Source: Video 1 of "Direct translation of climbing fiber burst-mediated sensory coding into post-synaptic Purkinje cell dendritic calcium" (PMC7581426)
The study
The authors use two-photon calcium imaging in awake, head-fixed mice on a disk treadmill, plus slice recordings, to study activity in climbing fibers (CFs, axons from the inferior olive) and in the Purkinje cells (PCs) they contact.

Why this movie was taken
It is the example of imaging both partners at once. In Pcp2-cre mice, CFs express the green calcium sensor GCaMP6f (virus injected into the inferior olive) and PCs express the red calcium sensor jRGECO1a; each gets brighter when calcium rises. Three strips show the same field: CF (top, grey), PC (middle, grey), merge (bottom, CF green, PC red). The field is in the molecular layer of lobule IV/V, about 30-50 µm below the dura, where CF varicosities and PC dendrites lie. Excitation 1000 nm. Analysed data are from rest; no stimulus is mentioned for this movie. Recorded at 32 Hz for 60 s; the file has about 301 distinct frames, so roughly 0.2 s each. Clock upper left; scale bar 20 µm.

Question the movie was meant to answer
How do the CF and PC calcium signals change over time, and what relation, if any, is there between them?

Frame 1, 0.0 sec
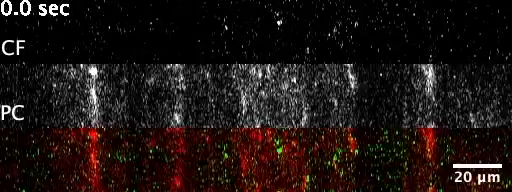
Each Purkinje cell spreads a flat dendritic tree through the molecular layer, and in the adult cerebellum usually a single climbing fiber from the inferior olive winds along it, making hundreds of synapses. From other work, an olivary spike burst, arriving about once a second at rest, lets calcium into the fiber's varicosities. The glutamate they release strongly depolarises the dendrite, which opens voltage-gated calcium channels throughout the tree. GCaMP6f in the fibers and jRGECO1a in the Purkinje cells report these two steps separately, so the movie can test whether each dendritic rise is paired with a presynaptic one, and whether their sizes vary together.

At the start the climbing fibers look mostly quiet: GCaMP6f is near background apart from a few small spots mid-field, probably varicosities. The Purkinje dendrites are already visible as several parallel bands, the pattern expected when flat, parasagittal trees are seen from the surface. One dendrite toward the left and another toward the right are brightest, but a single frame cannot separate raised calcium from resting fluorescence or stronger jRGECO1a expression. Because viral labelling may miss some fibers, a dendrite without visible GCaMP6f is not necessarily without climbing-fiber input.

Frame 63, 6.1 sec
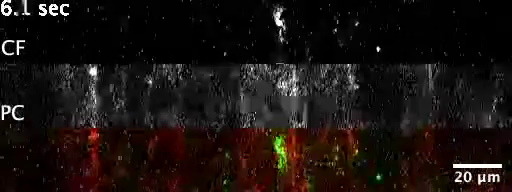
The climbing fibers are now firing repeatedly, sometimes as a group and sometimes nearly alone. GCaMP6f jumps in all the labelled fibers near 1.1 sec, in most again near 1.9 sec, in only a few near 3.1 sec, and in all near 4.9 sec, falling back in most within about half a second of that last event. At 6.1 sec the mid-field fiber stands out, with calcium up along a string of varicosities while most neighbours are dim. Group events probably reflect olivary neurons coupled by gap junctions, and the solo event one neuron's own burst.

The mid-field Purkinje dendrites brighten with the group events within about 0.2 sec. At 6.1 sec only the one beside the mid-field fiber is strongly raised, as expected if it is that fiber's target.

The left and right dendrites mainly fade, the right one to about half its starting brightness within 4 sec. That is too slow for clearance after one burst; falling resting calcium or a slow change of focus would fit. The right dendrite also flares with the group event at 4.9 sec although no GCaMP6f lies along it, so its fiber may be unlabelled.

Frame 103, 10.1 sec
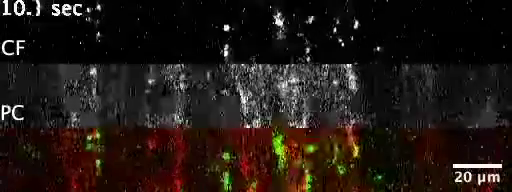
The labelled climbing fibers fire in two wide group events with changing partial events between, and each Purkinje dendrite tends to follow the fiber beside it. GCaMP6f rises in all the fibers at 7.3 sec and falls by 7.9 sec. At 8.1 sec the fiber just left of mid-field and the one along the left dendrite fire afresh while the mid-field fiber stays low; at 8.5 sec the mid-field fiber fires and those two are quiet. By 9.5 sec most are low apart from the right neighbour, and at 9.9 to 10.1 sec the whole group is active again.

Dendritic calcium shifts in the same way. At 8.1 sec the dendrites in the left part of mid-field are bright, and at 8.5 sec they have dimmed while the dendrite beside the mid-field fiber is up. All are bright at 7.3 and 10.1 sec. This swap is what olivary bursts driving separate dendrites would produce, and is hard to explain by bleed-through. The right dendrite stays dim.

The left dendrite loses much of its brightness over these seconds, a slow fall unrelated to single bursts, but on top of it brightens briefly at 8.1 and 9.9 to 10.1 sec, when the fiber along it fires.

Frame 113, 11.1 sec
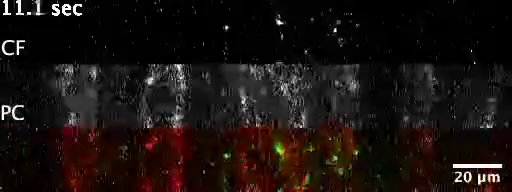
The group event winds down fiber by fiber, and dendritic calcium outlasts it where a fiber stays active. GCaMP6f is gone from the fiber along the left dendrite by 10.5 sec, and the fiber left of mid-field fades by 10.7 sec. The mid-field fiber stays fairly bright to about 10.7 sec. The lower stretch of its right neighbour rises again to its strongest near 10.5 sec and collapses only at 11.1 sec. A second burst in that neuron is the likeliest reason, since clearance and indicator kinetics can slow a fall but not reverse it.

The Purkinje dendrites match this order. Most of mid-field dims from 10.1 sec on, while the narrow dendrite over the right neighbour's lower stretch stays bright to about 10.7 sec and dims after it. That local match is what one climbing fiber driving one dendrite predicts.

The band farther from mid-field, of the two between the left and mid-field dendrites, gains brightness over the whole second with no GCaMP6f beside it. A rise this gradual is unlike a burst; a slow calcium change, a slow change of focus or an unlabelled input could cause it. The left dendrite stays dim.

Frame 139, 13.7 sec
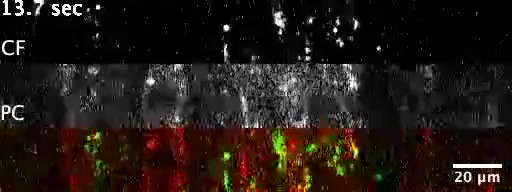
The labelled climbing fibers go through two group events with one nearly solo event between, and mid-field Purkinje calcium rises with the group events. By 11.5 sec GCaMP6f is up in the fiber left of mid-field; by 11.9 sec the mid-field fiber and its right neighbour have joined. Calcium then sinks. At 12.9 sec the fiber along the left dendrite fires almost alone, and by 13.3 sec little remains beyond one mid-field varicosity. From 13.5 to 13.7 sec all the labelled fibers are active, probably because more coupled olivary neurons fired together.

The mid-field dendrites are bright at 11.9 sec, dim to narrow bands by 13.3 sec and become broadly bright at 13.5 to 13.7 sec. One dendritic spot beside the mid-field fiber brightens without overlapping GCaMP6f, so bleed-through alone is an unlikely explanation.

Pairing is weaker elsewhere. The left dendrite does not brighten with its fiber's solo event at 12.9 sec and gains little at 13.5 to 13.7 sec. The two bands between it and mid-field keep brightening through the lull, to near their maximum by 13.3 sec, so this rise is independent of the visible bursts.

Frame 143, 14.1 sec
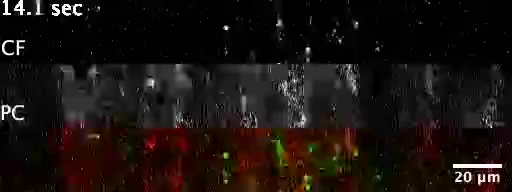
The wide group event ends, and calcium is being cleared from climbing fibers and Purkinje dendrites together, with no visible sign of a further burst. GCaMP6f falls by roughly a third to a half in most fibers at 13.9 sec. By 14.1 sec it is low in the mid-field fiber, the rightmost string and the fiber along the left dendrite. The fiber left of mid-field keeps nearly half of its signal, and the lower stretch of the right neighbour about two thirds. Such differences could reflect burst size, an added spike, local calcium clearance or how much sensor each varicosity holds.

The mid-field Purkinje dendrites fall over the same two frames. At 14.1 sec the dendrite over the right neighbour's lower stretch is the brightest one left, with a weaker patch at the far right beside a varicosity that also persists. So the dendrite that dims last lies beside the fiber that dims last, as expected if olivary bursts drive dendritic calcium entry fiber by fiber. Neither side clearly leads at 0.2 sec per frame, and the two sensors' kinetics differ, so synaptic timing cannot be read from this.

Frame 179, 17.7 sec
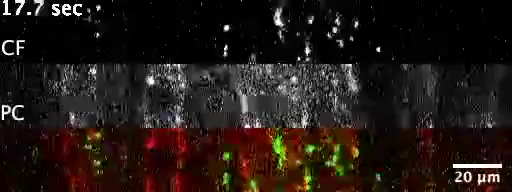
Climbing fibers fire two further group events, pass through a lull and end in a very wide event, with Purkinje calcium following each. At 14.3 sec the mid-field fiber, its right neighbour and the rightmost string fire without the fiber along the left dendrite. At 14.9 sec every labelled fiber is active, and at 15.5 to 15.7 sec most are again, the mid-field fiber only moderately. Intervals near 0.7 sec fit the usual olivary rate. Nearly all fade by 17.1 sec. At 17.3 sec the fiber left of mid-field and the right neighbour's lower stretch rise ahead of the rest, and at 17.7 sec strings of varicosities light up across the whole group.

The dendrite beside the mid-field fiber is bright at 14.3 and 14.9 sec, and the left-central dendrite is brightest at 15.7 sec, when the fiber to its left is strong and the mid-field fiber weaker. At 17.3 sec the dendrite over the right neighbour rises with that fiber. At 17.7 sec all mid-field dendrites are bright. These local matches suggest each dendrite follows its own fiber, while shared onsets probably reflect synchronous olivary firing.

The left dendrite brightens modestly at 17.7 sec. The outer of the two neighbouring bands stays bright through the lull.

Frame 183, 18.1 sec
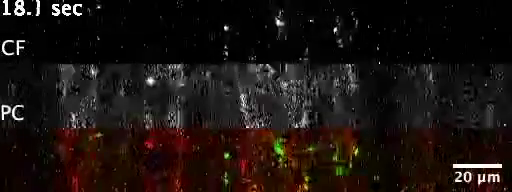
The wide group event is ending, and calcium falls in climbing fibers and Purkinje dendrites together, with no sign of a second burst. GCaMP6f drops to about half in most fibers by 17.9 sec and to about a third by 18.1 sec. The lower stretch of the right neighbour stays high at 17.9 sec and then falls most sharply. The mid-field fiber shrinks to a short bright stretch, and the fiber to its left and the rightmost ones keep only a few varicosities. A shared fall is expected when one synchronous burst is followed by calcium extrusion and buffering, with indicator decay added.

The mid-field Purkinje dendrites shrink from a broad bright area to narrower bands over the same 0.4 sec. Those beside the mid-field fiber and at the far right have halved by 17.9 sec, like their fibers, while dendrites in the left and central part of mid-field stay bright one frame longer. Neither side of the synapse clearly leads.

The left dendrite returns to its low level as its fiber fades. The two neighbouring bands also dim by about a third to a half, so part of their brightness at 17.7 sec was probably a transient on top of a slower, raised level.

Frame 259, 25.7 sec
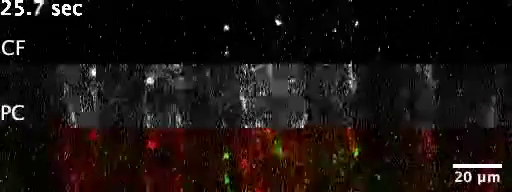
The labelled climbing fibers fire three wide events with different members, and Purkinje dendrites reflect who takes part. Near 19.3 and 20.9 sec GCaMP6f rises in the fiber along the left dendrite, the one left of mid-field and the rightmost string, but the mid-field fiber, nearly silent from 18.7 to 21.5 sec, hardly joins. At 22.5 sec it fires strongly together with all the others. The olivary neuron behind it thus sits out events its neighbours share, as loose synchrony would allow.

The dendrite beside the mid-field fiber stays dim or only moderately raised at 19.3 and 20.9 sec, while dendrites on both sides of it brighten, and it is brightest at 22.5 sec. This is strong evidence for pairing by fiber.

Activity then becomes partial. The right neighbour's lower stretch is up alone at 24.3 sec, the fiber left of mid-field joins by 24.9 sec and the mid-field fiber at 25.1 sec, and most are fading by 25.7 sec. The upper varicosity counted with the right neighbour rises without the lower stretch at 21.9 sec, so it probably belongs to another fiber. One mid-field varicosity stays visible through the lulls, which suggests high sensor content or resting calcium there.

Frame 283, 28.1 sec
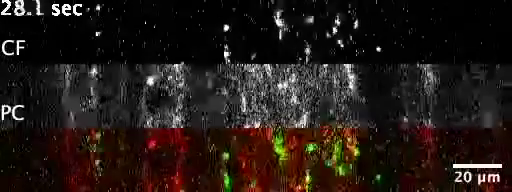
The labelled climbing fibers build from small bursts to another wide group event, and mid-field Purkinje calcium follows its spread. GCaMP6f rises in the mid-field fiber modestly at 26.1 sec and strongly at 26.7 sec, each time with the upper varicosity on its right, while the fiber along the left dendrite fires almost alone between, at 26.5 sec. At 27.1 to 27.3 sec the right neighbour takes over. The fiber left of mid-field joins by 27.7 sec, and at 28.1 sec all the labelled fibers are active, including the rightmost and the one along the left dendrite, probably as more coupled olivary neurons fire together.

The dendrite beside the mid-field fiber brightens slightly at 26.1 sec and strongly at 26.7 sec. At 27.3 sec it is dim, while the dendrites beside the active right neighbour and the rightmost fiber are raised. By 28.1 sec the whole mid-field is bright.

At 28.1 sec the right dendrite and the band nearer mid-field also jump from low levels, although no GCaMP6f is visible along them. Unlabelled fibers sharing the synchronous olivary drive would explain this. The other band is bright throughout and rises only slightly.

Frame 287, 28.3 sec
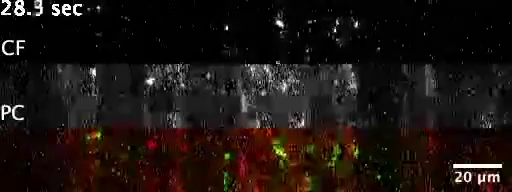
The wide group event is subsiding: calcium falls in nearly all the labelled climbing fibers at once, with no sign of a second burst. GCaMP6f first weakens modestly in most of the group while the mid-field fiber already drops by nearly half. About 0.4 sec after the peak, most fibers have fallen to between a quarter and a half of it. The fiber left of mid-field keeps little more than one varicosity and the mid-field fiber one bright spot, while the rightmost varicosity stays comparatively bright. A shared decline is expected if one synchronous olivary burst is followed by calcium extrusion and buffering, with indicator kinetics adding to the decay.

Mid-field Purkinje calcium retreats over the same interval, from a broad bright area to patches, and in step with the fibers: the dendrite beside the mid-field fiber falls early, like that fiber, while those at the far right keep about half. The right dendrite and the band nearer mid-field fall back by more than half without visible fibers, and the other band dims partly, although a bright spot on it persists. Their joint rise and fall fits unlabelled fibers sharing the olivary drive.

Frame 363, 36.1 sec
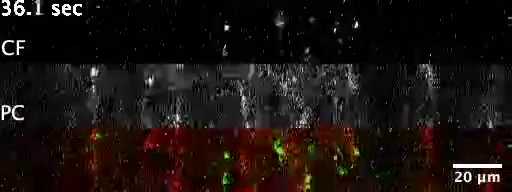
The labelled climbing fibers fire two more wide group events, near 30.5 and 32.7 sec, with partial events between and after. GCaMP6f rises in all of them at 30.5 sec. At 31.3 sec the fiber left of mid-field, the mid-field fiber and its right neighbour fire without the one along the left dendrite, and at 32.7 sec the whole group is up again. At 34.5 sec the fibers along the left dendrite and left of mid-field and the right neighbour are strong, while the rightmost string is silent. At 35.9 sec a similar set fires with the mid-field fiber, and it is decaying at 36.1 sec. Olivary neurons that are only loosely synchronised would produce this.

Mid-field Purkinje calcium rises with each event and falls between them. At 34.5 sec the left-central dendrites and the one over the right neighbour brighten while those beside the silent rightmost string stay low, which again supports local pairing. The left-central dendrite, dim at 32.3 sec when the fiber to its left is silent, is bright at 34.5 sec when that fiber fires.

The left dendrite brightens at 34.5 and 35.9 sec with its own fiber. The right dendrite rises briefly near 34.3 sec without visible GCaMP6f, as an unlabelled input would explain.

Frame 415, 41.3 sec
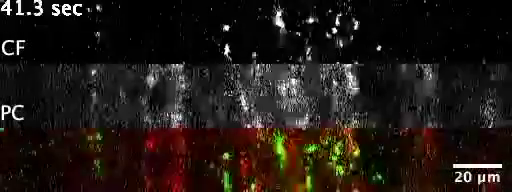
The labelled climbing fibers pass through several group and partial events, ending in another very wide one. At 37.5 sec nearly all fire together except the lower stretch of the right neighbour, which stays dark; at 38.3 sec that stretch fires while most others are low. After a lull at 38.7 sec most join at 39.3 sec. At 40.1 sec activity is mostly in the mid-field fiber and the right neighbour's lower stretch, and at 40.9 sec the fiber left of mid-field joins those two. By 41.3 sec strings of varicosities light up across the whole group, probably as more coupled olivary neurons join.

Purkinje dendrites follow member by member. At 37.5 sec the rightmost dendrites are bright while the one over the silent right neighbour is only weakly raised; at 38.3 sec it alone brightens. The rightmost dendrites, dim at 38.7 and 40.3 sec, are at their brightest at 41.3 sec beside their active fibers. The two bands and the right dendrite also brighten then without visible GCaMP6f, as unlabelled fibers sharing the drive would explain.

The left dendrite, however, stays dim at 41.3 sec despite active varicosities alongside, so that pairing is unreliable by eye.

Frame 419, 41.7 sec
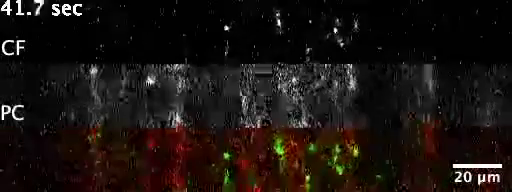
The wide group event is subsiding, with calcium falling across the labelled climbing fibers and no sign of a separate second burst. At 41.5 sec most are only moderately weaker, and the rightmost string is as bright as at 41.3 sec. By 41.7 sec the fiber along the left dendrite has nearly vanished and the mid-field fiber and its right neighbour keep a few varicosities, while the rightmost string is still clear. This is expected when a roughly synchronous olivary burst is followed by calcium extrusion and buffering, with indicator decay superimposed; the rightmost neuron may have fired slightly later or longer.

Mid-field Purkinje calcium retreats with the same ordering. The rightmost dendrites hold most of their brightness at 41.5 sec, like their fibers, while the others have fallen further; by 41.7 sec all are dim or patchy. The two bands and the right dendrite dim without visible fibers, so their shared rise and fall again fits unlabelled inputs.

The left dendrite is slightly brighter at 41.5 and 41.7 sec, as its fiber fades. The change is small; a slower jRGECO1a response, another input or compression could explain it.

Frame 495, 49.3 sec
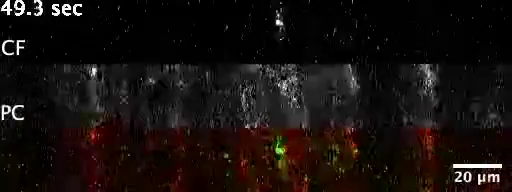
The labelled climbing fibers fire wide group events near 43.9, 46.1 and 47.7 sec with partial ones between, then fall silent except for one. At 42.7 sec mainly the mid-field fiber and the one to its left rise. All fire at 43.9 sec. At 45.5 sec the mid-field fiber is dim while the upper varicosity on its right and the fiber left of it are active; most join at 45.9 to 46.1 sec, and at 46.7 sec the mid-field fiber is up almost alone. At 47.7 sec the group fires again, only weakly along the left dendrite. At 49.3 sec only the mid-field fiber rises, probably from its own burst.

Mid-field Purkinje calcium rises with each group event. At 49.3 sec only the dendrite beside the mid-field fiber brightens clearly, with the lower band near the silent right neighbour dark, supporting fiber-by-fiber pairing.

Meanwhile the outer of the two bands fades steadily from about 45 sec to near its minimum by 49 sec, and the right dendrite brightens over the same seconds. These opposite trends are too slow to be single olivary bursts. A slow change of focus or slow calcium changes are likelier, with brief steps at group events added on the right dendrite.

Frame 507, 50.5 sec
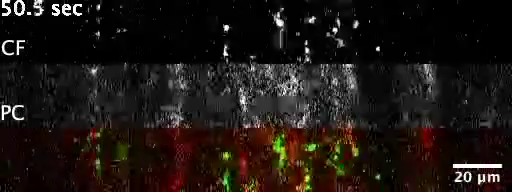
The climbing fibers go from a solo burst to another wide group event, and mid-field Purkinje calcium follows in steps. GCaMP6f in the mid-field fiber decays to one varicosity by 49.7 sec, while a lower stretch of its right neighbour briefly rises and the dendrite beside that stretch brightens. This local match again supports fiber-by-fiber pairing. After a lull, the mid-field fiber fires strongly at 50.3 sec, about a second after its previous burst, and the dendrite next to it brightens. By 50.5 sec its neighbours on both sides, the rightmost fibers and the one along the left dendrite have joined, with dendritic calcium now broad and including the rightmost dendrites. Loosely coupled olivary neurons could produce this short lead, but sampling is too coarse to time it.

The left dendrite stays dim beside active varicosities, as at 41.3 sec, so a different target remains possible. The band nearer mid-field flickers weakly near 49.7 sec, is dark at 50.3 sec and jumps at 50.5 sec with the group, which fits an unlabelled fiber sharing the olivary drive.

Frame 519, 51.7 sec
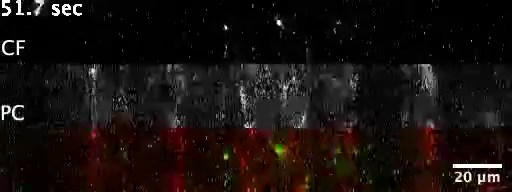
The wide event does not simply decay: some climbing fibers pulse again twice, about 0.4 sec apart, while others fall silent. GCaMP6f in the fiber along the left dendrite is gone by 50.9 sec, and the rightmost string fades steadily. In the fiber left of mid-field, the mid-field fiber and the right neighbour's lower stretch it dips at 50.7 sec, is strong again at 50.9 sec, weakens at 51.1 sec, recovers at 51.3 sec and is low by 51.7 sec. Repeated bursts in a subset of olivary neurons would explain this. Other work describes subthreshold oscillations in these cells that shape their bursts (PMC2777250), and synchrony within the subset would suit coupled neurons; both are inferences here.

Purkinje calcium pulses with them. The dendrites beside the mid-field fiber and over the right neighbour brighten at 50.9 sec, dim at 51.1 sec and brighten again at 51.3 sec, then retreat as synaptic drive ends and calcium is cleared. Agreement between fibers and their dendrites makes a compression flicker an unlikely cause.

The left dendrite stays dim until a slight rise at 51.7 sec. The right dendrite stays fairly bright throughout. The band nearer mid-field is up at 50.5 and 51.3 sec but dark between, without visible GCaMP6f.

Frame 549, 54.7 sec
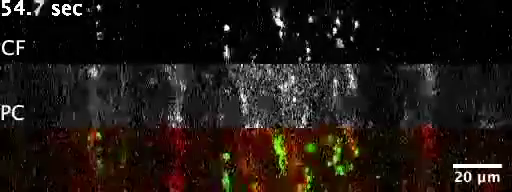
The labelled climbing fibers fire in two group events about 1.6 sec apart, and mid-field Purkinje calcium rises and falls with both. GCaMP6f climbs first in the mid-field fiber at 52.5 sec, with a rightmost varicosity. By 53.1 sec the fiber left of mid-field, more rightmost varicosities and those along the left dendrite have joined, but the lower stretch of the right neighbour stays dark. After a lull, broken at 54.1 sec by a small burst in the fiber left of mid-field and that lower stretch, the whole group is active at 54.7 sec, probably because more coupled olivary neurons fired together.

The dendrite beside the mid-field fiber and the rightmost one brighten at 52.5 sec with their fibers. At 53.1 sec the rightmost is up again while the dendrite over the silent right neighbour stays dim, and at 54.7 sec all are bright. This again supports local pairing.

The left dendrite is moderately raised from 52.3 to 53.3 sec and at 54.7 sec, when varicosities along it are active, and dim in the lull, so it probably does follow that fiber, though weakly. The right dendrite, bright at 52.3 sec, declines over these seconds independently of the events.

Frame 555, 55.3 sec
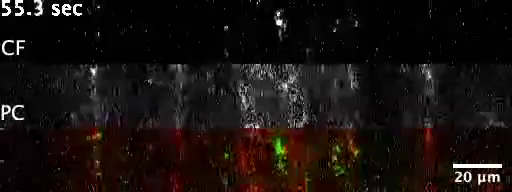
The wide group event subsides in most climbing fibers, but the mid-field fiber probably fires again before the others do. GCaMP6f falls by more than half along the left dendrite by 54.9 sec, and the fiber left of mid-field and the right neighbour's lower stretch fade by 55.3 sec, as expected when calcium is cleared after one burst. The mid-field fiber drops to about a third at 54.9 to 55.1 sec, then brightens and lengthens at 55.3 sec, with a faint rise along the left dendrite. An added burst or spike in that olivary neuron would explain this.

Mid-field Purkinje calcium retreats from a broad area. The rightmost dendrites dim with their fibers, and the dendrite over the right neighbour's lower stretch falls more slowly, as that fiber does. The dendrite beside the mid-field fiber is low at 55.1 sec and partly recovers at 55.3 sec, again consistent with local pairing.

The left dendrite dims as its fiber fades, with no later rise, so this event gives no support to a delayed response. The right dendrite keeps declining slowly, without visible GCaMP6f.

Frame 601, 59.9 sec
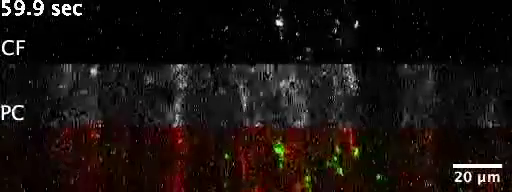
The recording ends with another wide group event among smaller ones. GCaMP6f is low almost everywhere at 56.1 sec. At 56.5 sec it rises in the fibers along the left dendrite and left of mid-field while the mid-field fiber is silent; at 57.1 to 57.5 sec the mid-field fiber and a rightmost varicosity rise instead. At 58.1 sec nearly all fire together, the one along the left dendrite included, except the lower stretch of the right neighbour. At 58.9 sec most of the same fibers fire again, and by 59.9 sec only the mid-field fiber and some rightmost varicosities are moderately raised. Loosely synchronised olivary neurons would explain this.

Purkinje pairing holds. At 56.5 sec the left-central dendrites brighten and the one beside the silent mid-field fiber does not; at 57.1 sec the reverse is seen. At 58.1 sec the mid-field and rightmost dendrites are bright, and at 59.9 sec the dendrite beside the mid-field fiber is only modestly raised, like that fiber. The left dendrite rises at 56.3 to 56.5, 58.1 and 58.9 sec with its fiber.

The band nearer mid-field is bright at 59.9 sec without visible GCaMP6f, as an unlabelled input would explain. Small events too are thus usually matched in the adjacent dendrite.

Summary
Each Purkinje cell usually receives one climbing fiber. From other work, its olivary bursts raise calcium in the varicosities, and the released glutamate depolarises the dendrite, opening calcium channels there. Here GCaMP6f reported the fibers and jRGECO1a the dendrites.

The labelled fibers fired repeatedly from 1.1 sec on without any visible stimulus, most at about 0.5 to 0.8 events per second, within the spontaneous range reported in awake mice (PMC4158287). About two dozen times, every 1 to 5 sec, most of them rose together (for example 1.1, 4.9, 7.3, 13.7, 22.5, 30.5, 41.3, 54.7 and 58.1 sec). Between these came partial and solo events (6.1, 49.3 sec) with changing members. Loose synchrony among gap-junction-coupled olivary neurons probably explains this. After group events both signals usually fell to about 60% of the rise in 0.2 sec and 25 to 40% in 0.4 sec, as clearance plus indicator decay would predict. Near 50.5 to 51.3 sec several fibers pulsed three times at about 0.4 sec intervals, probably from repeated bursts.

Alongside this, dendrites at the flanks changed slowly. The left one lost about half its brightness in 10 sec, the right one faded, recovered by about 48 sec and faded again, and the outer band beside the left dendrite rose near 10 sec and faded after 45 sec. These trends did not follow the bursts.

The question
Both signals rise and fall repeatedly and are positively related, with local matching. Mid-field dendrites brighten with group events, typically by about 15 to 40% of their mean, in the same 0.2 sec frame or the next. Each of the clearest fibers is matched best by a narrow strip of dendrite next to it: when the mid-field fiber sits out group events (19.3, 20.9 sec) its dendrite stays dim or only modestly raised, and when it fires alone (6.1, 49.3 sec) that dendrite brightens nearly alone. For this pair the two signals correlate strongly over the minute (about 0.9), and larger fiber events tend to go with larger dendritic ones; other pairs are weaker. An isolated bright varicosity at the right leaves no local spot in the dendritic signal, so bleed-through is not the general cause. The flanking dendrites show smaller rises with the group although some have no visible fiber, so unlabelled fibers probably contribute. Limits: sampling at 0.2 sec can make sizes covary simply because both sensors are caught at the same moment after a burst, compression blurs small changes, and delays and cause cannot be measured here.

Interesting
1. Group membership changes: the mid-field fiber skips some events, fires alone in others, and leads at 50.3 sec. Coupling strength or excitability may differ among olivary neurons. Changing membership is fairly certain, leading much less so. Faster imaging of many fibers, with and without olivary gap junctions (connexin 36), would test this.

2. Three fibers and their dendrites pulse together three times near 50.5, 50.9 and 51.3 sec. A brief olivary oscillation or chance repeats could explain it. The pulses are fairly certain, the rhythm is not, being seen once at coarse sampling. Olivary recordings, or full-rate traces over many minutes, would show whether such trains recur.

3. Flank dendrites drift over tens of seconds, the outer band and the right dendrite in opposite directions, while bands more than 100 µm apart change together. A slow change of focus is likely, slow calcium changes are possible. The trends are certain, their cause unknown. A calcium-insensitive co-label in the Purkinje cells would separate the two.

